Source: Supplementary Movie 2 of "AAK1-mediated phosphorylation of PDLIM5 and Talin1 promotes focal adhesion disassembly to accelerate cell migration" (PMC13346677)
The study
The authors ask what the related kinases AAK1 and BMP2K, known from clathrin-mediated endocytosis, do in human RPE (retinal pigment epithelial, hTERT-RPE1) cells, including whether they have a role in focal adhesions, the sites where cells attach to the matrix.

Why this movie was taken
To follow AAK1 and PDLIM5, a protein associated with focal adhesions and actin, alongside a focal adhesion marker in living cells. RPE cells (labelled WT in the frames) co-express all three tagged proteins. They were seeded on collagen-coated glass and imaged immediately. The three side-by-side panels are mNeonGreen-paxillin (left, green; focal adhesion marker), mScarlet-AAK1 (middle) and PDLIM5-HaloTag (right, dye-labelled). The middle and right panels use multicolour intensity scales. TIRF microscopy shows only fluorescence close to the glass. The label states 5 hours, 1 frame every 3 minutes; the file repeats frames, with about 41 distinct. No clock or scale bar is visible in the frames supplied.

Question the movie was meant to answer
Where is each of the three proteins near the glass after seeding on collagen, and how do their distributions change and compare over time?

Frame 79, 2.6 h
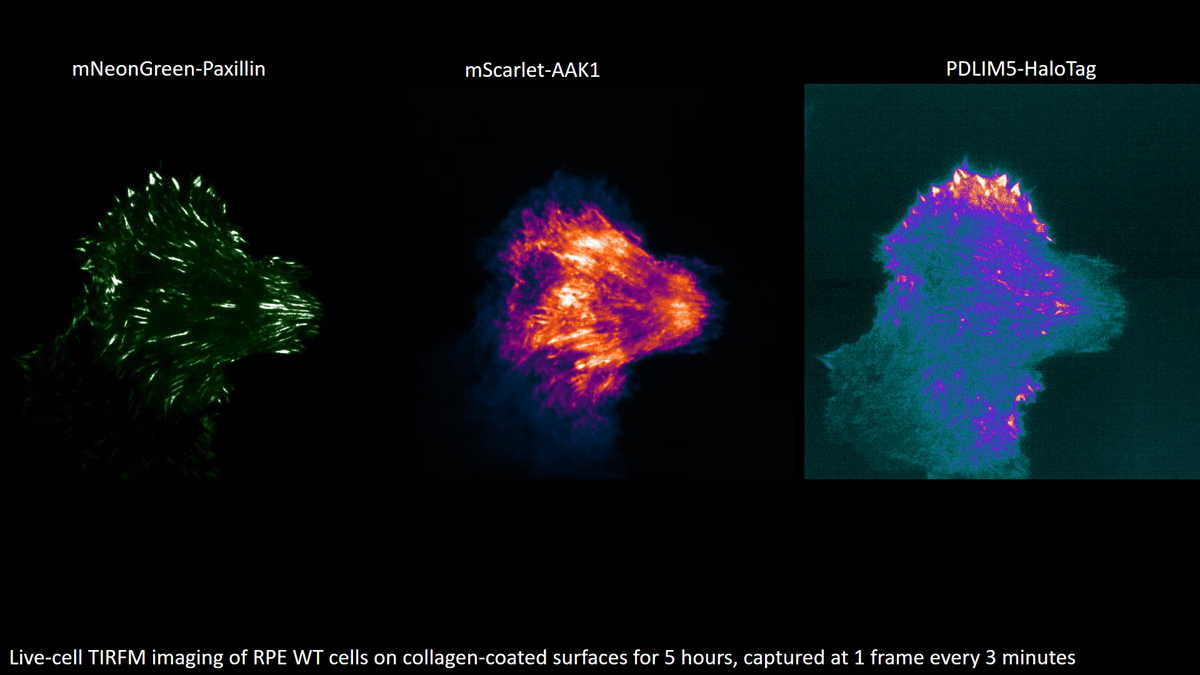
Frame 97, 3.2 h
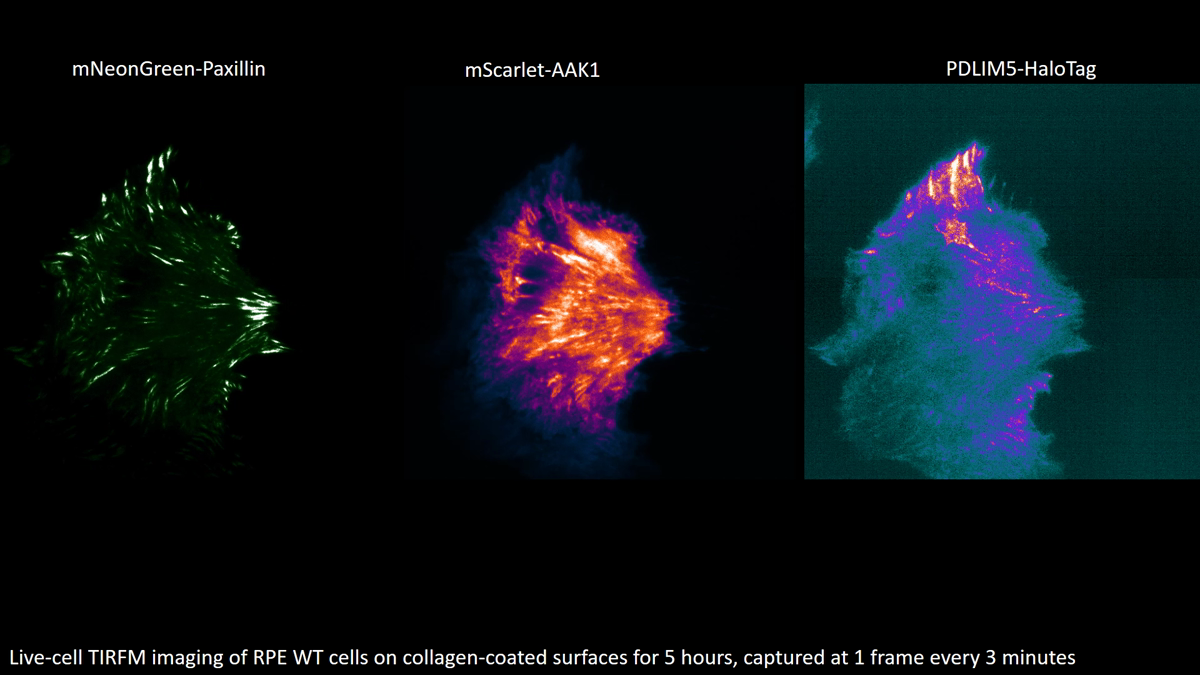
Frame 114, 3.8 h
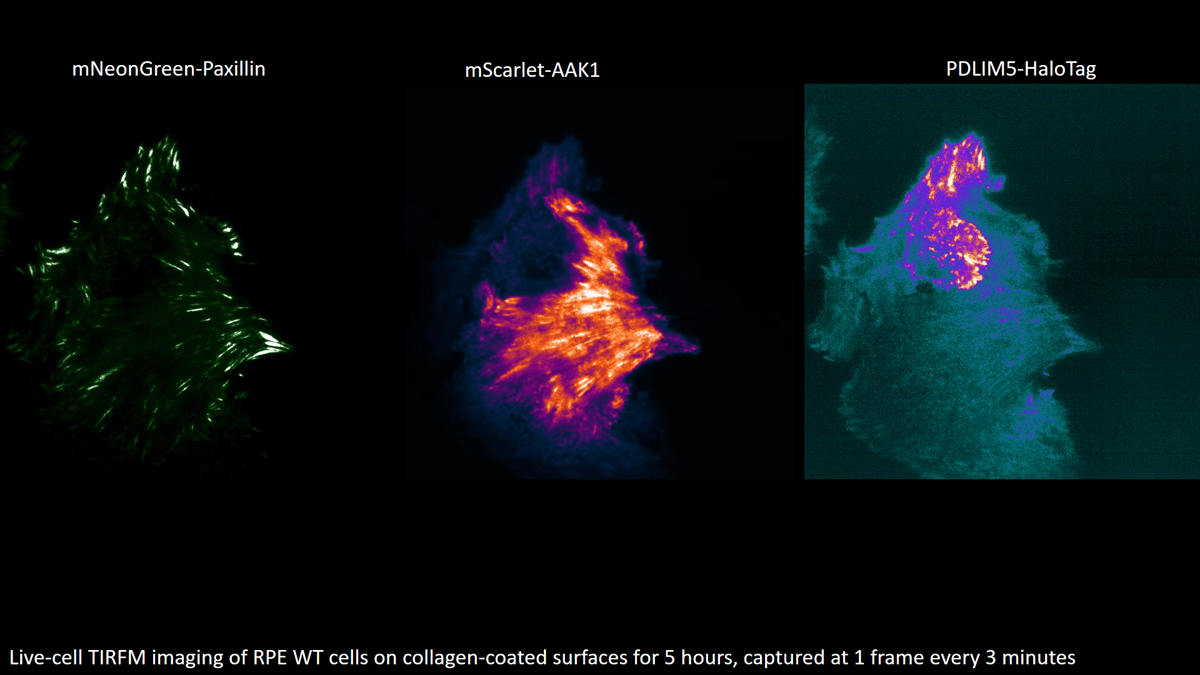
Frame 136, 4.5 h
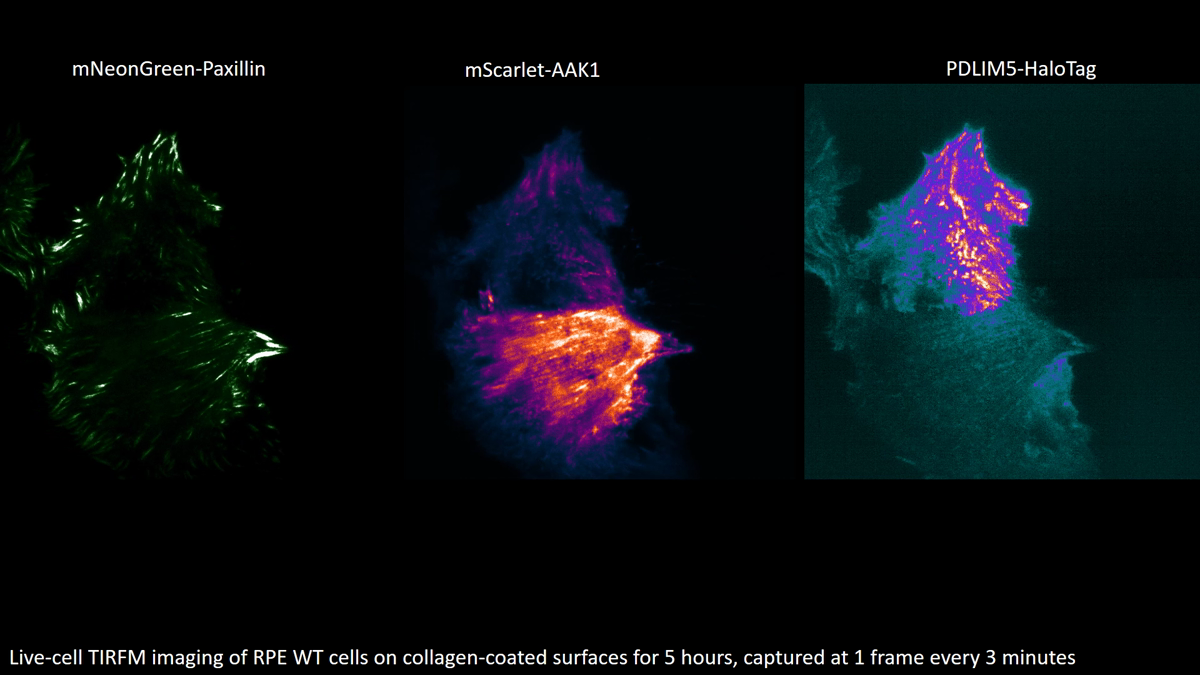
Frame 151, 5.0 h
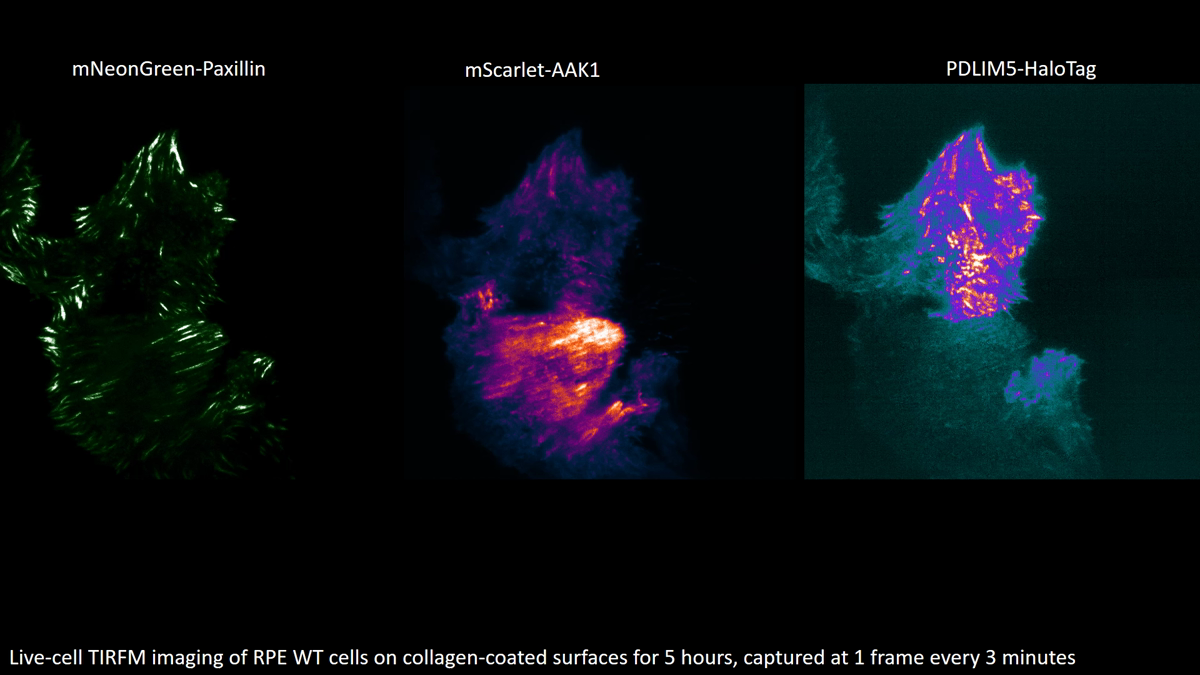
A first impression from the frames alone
AAK1 forms long fibres that run beyond the paxillin plaques. From about 2.6 h AAK1 changes from a mottled sheet to coarse streaks and then nearly continuous fibres radiating from the rear. Many are longer than the paxillin plaques, and the brightest AAK1 patches extend well outside paxillin. An endocytic kinase would ordinarily be expected as diffraction-limited coated-pit puncta (established knowledge). The fibres could be AAK1 along stress fibres, AAK1 on flat clathrin lattices or paxillin-poor reticular-type adhesions between focal adhesions, or ridges of membrane pulled to the glass by tensed actin (all inference). The first two would be a second AAK1 pool beyond focal adhesions.

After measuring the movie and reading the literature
AAK1 streaks follow and outlast paxillin adhesions
The AAK1 streaks under these cells are real, parallel to the adhesions and spread beyond them; their pattern lags behind paxillin, which the paper already reports, while their likely link to actin fibres is shown in a still figure of the paper but cannot be tested in this movie.

AAK1 is known as an endocytic kinase, so dots at clathrin pits would be expected. The first reader saw fibres reaching past paxillin and suspected a second AAK1 pool.

What cannot be settled comes first. This movie has no actin, membrane, clathrin or integrin channel, and it is one field. Two tests of the most novel reading, an AAK1 trail left by vanished adhesions, were weak. After bright plaques vanished, AAK1 kept half its contrast at 93 of 169 sites one image later but at only 52 of 169 after three. An edgeward AAK1 tail, which looked significant by plaque view, was not by track: 35 of 54 positive, interval crossing zero.

The streaks themselves are real. AAK1 texture becomes steadily more aligned and comes to lie within 6-9 degrees of paxillin's direction. Around plaques it extends 17 px along the axis against 9 for paxillin, and about 42% of AAK1 ridge area lies off paxillin. However, segmented AAK1 pieces are no longer than paxillin pieces, the change is gradual, and the movie probably spans under two hours, judging by the paper's 95 and 110 min labels.

AAK1 also lags. Its pattern resembles past paxillin more than future paxillin in 11 of 13 tiles at one and two images and 9 of 13 at three in the late half, in 8 to 9 of 10 in the early half, and in 12 to 13 of 15 frames in the dim area of mostly other cells. Paxillin against itself shows no such bias and PDLIM5 shows the reverse. Free re-alignment does not remove it. This agrees with the paper's Fig. 6c, from 823 adhesions, where PDLIM5 declines early and AAK1 late. The lag explains only part of the off-paxillin signal: future paxillin also covers these ridges above background, and about 46% had no paxillin in the preceding six images.

Paper figures fill much of the gap. AAK1 matches Lifeact streaks in Fig. 5c. Clathrin is punctate beside AAK1 streaks in Fig. 1c, which makes lattices unlikely. Cytosolic BFP is smooth in a cell with streaky AAK1, and WGA does not follow the streaks, which makes membrane ridges unlikely, though those controls address adhesions rather than gaps.

The finding is therefore largely ordinary within this paper: AAK1 on the adhesion and actin system, turning over later than paxillin. What remains is the unquantified off-paxillin pool. Imaging endogenous AAK1 with actin and integrin through adhesion loss would settle it.

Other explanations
1. AAK1 mainly on stress fibres (0.45 as the major part). For: Fig. 5c, AAK1 and Lifeact in matching streaks, captioned colocalization; 46% of off-paxillin ridge never had recent paxillin. Against: nothing decisive; the lag is not specifically predicted. No actin in this movie.
2. Membrane ridges or uneven TIRF depth (0.1). Against: BFP is smooth while AAK1 is streaky in the same cell, and WGA does not follow the AAK1 streaks in the magnified panel; the PH probe is smooth at adhesions but without AAK1 in that image. For: WGA is itself patchy, and controls were aimed at adhesions, not the gaps. PDLIM5 and AAK1 lagging in opposite senses also argues against one shared membrane artefact.
3. Flat clathrin lattices or reticular adhesions (0.07). Against: clathrin light chain is punctate beside AAK1 streaks (Fig. 1c); the reticular type is punctate, worm-like or networked. For: focal adhesions can convert into non-canonical ones as paxillin leaves. No AP2 or integrin beta5 at these streaks.
4. Overexpression enlarges the off-adhesion pool (0.25): rescue lines are about three-fold over endogenous; level in this line and endogenous AAK1 images were not found.
5. Bleed-through, misregistration, drift (<0.03): bright edge plaques are weak in AAK1; lag survives re-alignment.

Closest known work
Nearest: PMC13346677 (source, opened). Same: AAK1 streaks on collagen, AAK1 with Lifeact, AAK1 later than paxillin and PDLIM5. Left as new: only the size of the off-paxillin share and that the lag shows in the whole streak pattern. PMC10920918 (opened): focal adhesions lose paxillin and gain stonin1 with integrin kept; similar order, but the keyword search returned no AAK1 passage. PMC10754285 (opened): PDLIM proteins between actin and trafficking; no AAK1 passage returned. PMC4846324 and PMC10225744 (abstracts only): Dab2/clathrin at integrin clusters without force; reticular adhesions at flat clathrin lattices. Seven searches found no other paper with AAK1 on stress fibres or adhesion remnants.

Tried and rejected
Channel misregistration corrected (AAK1 -3,0; PDLIM5 -5,+2 px) and lag retested with free shifts. Three near-duplicate images removed. Random-orientation control: AAK1 FWHM drops from 17 to 7 px. AAK1 fibres longer than paxillin by segmentation: not found. Edgeward AAK1 tail: apparent by plaque view (71 of 118), not significant by track (35 of 54); it can no longer count against stress fibres. Durable AAK1 trail at single lost plaques: not supported beyond about one image. 'Ten of ten frames' comes from one cell and consecutive frames; tile, early/late and dim-area counts are given instead. Intensities are RGB sums of a colour map, monotonic but not linear.

